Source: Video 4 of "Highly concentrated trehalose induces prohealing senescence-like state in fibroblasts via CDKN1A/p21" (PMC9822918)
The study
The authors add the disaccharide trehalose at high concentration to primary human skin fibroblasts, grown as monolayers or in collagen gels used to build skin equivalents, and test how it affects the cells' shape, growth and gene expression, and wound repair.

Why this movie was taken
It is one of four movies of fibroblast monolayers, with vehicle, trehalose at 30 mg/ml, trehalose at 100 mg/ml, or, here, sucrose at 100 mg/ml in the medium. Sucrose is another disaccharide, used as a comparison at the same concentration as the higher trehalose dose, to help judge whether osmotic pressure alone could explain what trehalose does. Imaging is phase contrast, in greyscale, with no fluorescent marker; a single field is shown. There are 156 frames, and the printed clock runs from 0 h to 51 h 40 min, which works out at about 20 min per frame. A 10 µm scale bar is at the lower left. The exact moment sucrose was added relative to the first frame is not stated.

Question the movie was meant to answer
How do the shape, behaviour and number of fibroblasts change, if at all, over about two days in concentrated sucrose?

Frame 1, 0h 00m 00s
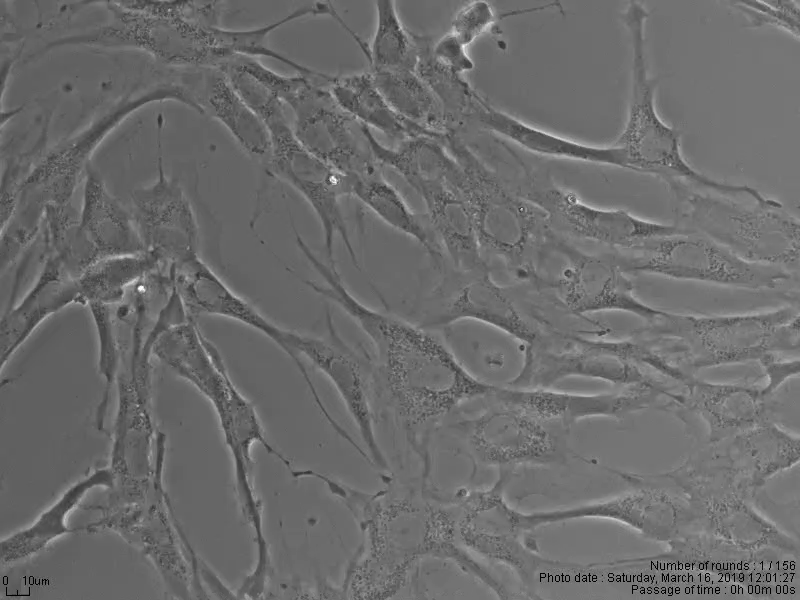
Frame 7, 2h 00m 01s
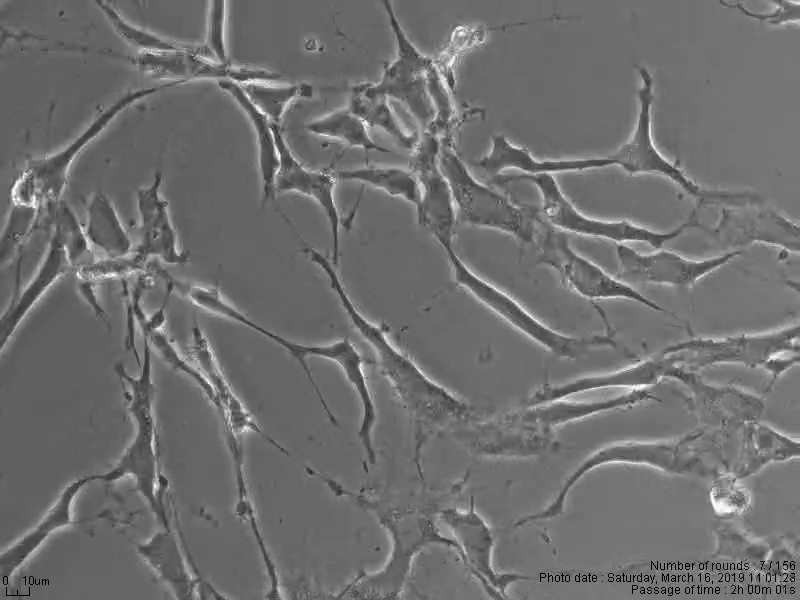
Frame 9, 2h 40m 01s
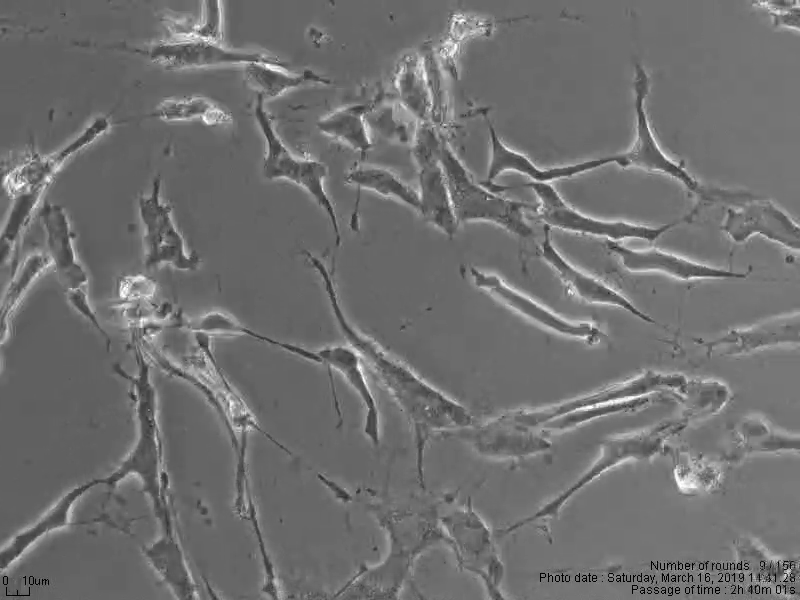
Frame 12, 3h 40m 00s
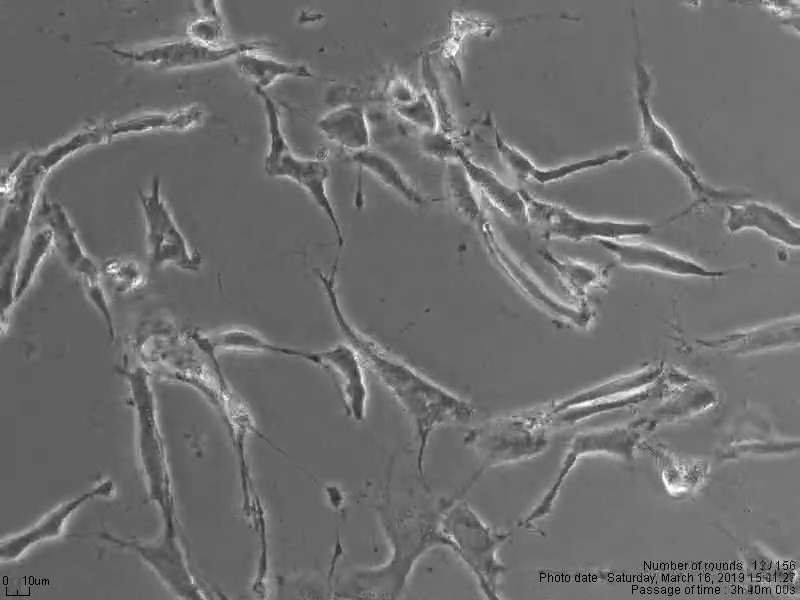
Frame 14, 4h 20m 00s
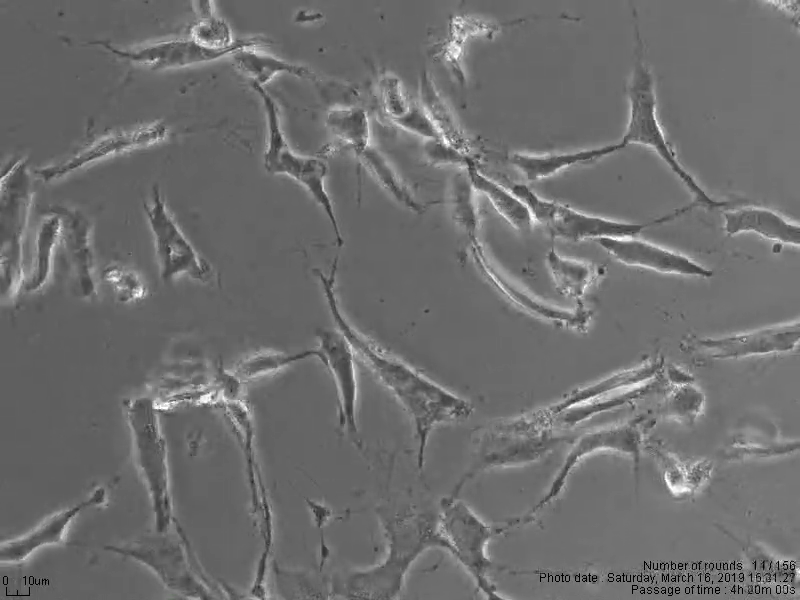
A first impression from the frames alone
The comparison sugar is itself destructive: temporary recovery, then near-total loss over about a day. Seen: spread fibroblasts retract by about 2 h. Some re-spread up to about 16 h, then almost all lose refractility one by one, with no recognisable division. Known: sucrose barely crosses the membrane, and shrinkage completes in minutes, so failures spread over 5 to 45 h are not the immediate osmotic shock. Inference: the late phase is a separate process, such as exhausted volume regulation, loss of adhesion-dependent survival, or sucrose taken up by endocytosis and stored in lysosomes. My notes record that the matching trehalose field mostly recovered. Sucrose may therefore be a harmful comparator rather than a neutral osmotic control, and a trehalose benefit cannot be read from this pair alone.

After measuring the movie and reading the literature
Concentrated sucrose kills fibroblasts that trehalose spares
In the one filmed field, skin fibroblasts in 100 mg/ml sucrose pull in over two to three hours, a few spread again for some hours, and almost all motion stops by about 50 hours, while the one field in 100 mg/ml trehalose stays mostly spread and mobile; the paper already reports the sucrose death.

The tests that would settle the cause are absent: osmolality, washout, a death dye, a lysosome marker and a second sucrose field. What follows is one field per treatment.

Fibroblasts in 100 mg/ml sucrose stop moving and lose their form, and the authors already report that they die. The movie adds timing. Cells draw in over two hours: bright halos rise from 0.67% to 3.60% of pixels, while all three other movies fall slightly. When sucrose was added is unknown. Three cells of roughly thirty then flatten again. The one measured grows from 3582 to 6137 pixels by 7.3 h and shrinks to 2235 by 14.3 h; another lasts to about 33 h. All three later fail. The field as a whole never rebounds, so "temporary recovery" describes a minority. Motion fails unevenly: 148 of 206 cell tiles active at 15 h, 39 of 182 at 30 h, 1 of 185 at 50 h, against 316 of 363 in matching trehalose.

Some measurements soften the contrast. Trehalose cells also lose area before recovering, and some round up. A looser measure finds 8.9% of sucrose tiles still active after 45 h and only 73% of trehalose tiles after 48 h. Vehicle area also falls early, so part of the early fall in all movies is imaging.

A second, separate late process is not required. Staggered failure is expected near an osmotic limit: HL-60 cells survive two hours in 300 mM sucrose, and mouse fibroblasts raise p53 maximally at 587-600 mOsm. The arms differ by 2 h, which counts against late lysosomal storage as the main difference. It also counts against a purely osmotic account, because the loads are nearly equal. I therefore put osmotic load alone at only 50%.

The warning about the control is fair. The paper argues that because sucrose kills, trehalose's effects are not osmotic. But a killing comparator shows that the sugars differ; it does not show that survivors are free of osmotic stress. Both sugars lower the CCK-8 signal only at 100 mg/ml, trehalose less. The trehalose is dihydrate, so it may be about 264 mM against 292 mM sucrose; whether it was weighed uncorrected is unknown. The trehalose field also began denser. That sucrose is not a neutral comparator was already seen in keratinocytes.

Verdict: observation confirmed in 1 of 1 sucrose movies, death already in the source paper, mechanism untested. What remains new is a small kinetic description and a criticism of one control.

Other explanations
Probabilities exclude one another and, with the 50% above, sum to 100%.
1) Osmotic load plus a real sugar difference (trehalose protects, or sucrose harms more at equal osmolality): 27%. For: arms differ from 2 h. Against: molarity, density and field not matched.
2) Separate late sucrose process such as lysosomal storage: 8%. For: sucrosomes form in NRK fibroblasts (abstract only). Against: arms already differ within 2-3 h; no clear vacuole-filled phase in the crops, though without a marker this is weak.
3) Seeding density, position or one bad well: 10%. For: sucrose field starts sparser, mask 0.562 against 0.678, 0.846, 0.904; 1 field. Against: CCK-8 falls in all plotted replicate points.
4) Contaminated or mishandled sucrose stock: 5%. For: no sucrose supplier in the reagents passage. Against: 30 mg/ml harmless in CCK-8.
Drift, frozen frames or focus as the cause of stillness: rejected.

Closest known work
Nearest: PMC9822918 (opened), the source. Same movie, same main result. Left as new: only the timing, 3 re-spread cells, and the criticism of the control.
PMC4510620 (opened): graded NaCl in NIH3T3 mouse fibroblasts, p53 maximum 587-600 mOsm, caspase-3 rising; differs in solute, species and 2-4.5 h exposure.
PMC6973338 (opened): 300 mM sucrose shrinks HL-60/S4 cells, which stay viable about 2 h; no day-long follow-up in passages read.
PMC4916512 (opened): sucrose at 100 mM, used to test osmotic stress in keratinocytes, itself induces autophagy as trehalose does; so sucrose as a non-neutral comparator is already known. No sucrose death in passages read.
PMC3914279 (opened): trehalose to 10% gives G2/M arrest and apoptosis in melanoma cells; no sucrose treatment arm found.
PMC11151095 (not opened, abstract): sucrosomes in NRK fibroblasts.

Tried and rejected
Drift, repeated frames and compression as causes of stillness: rejected; result holds at three motion thresholds. Mask loss as a measure of early shrinkage: rejected, since vehicle falls too. Halo as a measure of late death: rejected, since vehicle rises to 8.65%. Exact cell counts: abandoned because cells overlap; about 30 at frame 12 is a visual estimate. Eight literature searches found no closer death curve in sucrose-treated dermal fibroblasts. First version gave overlapping probabilities; these are now exclusive, and the osmotic-only and novel readings were lowered.

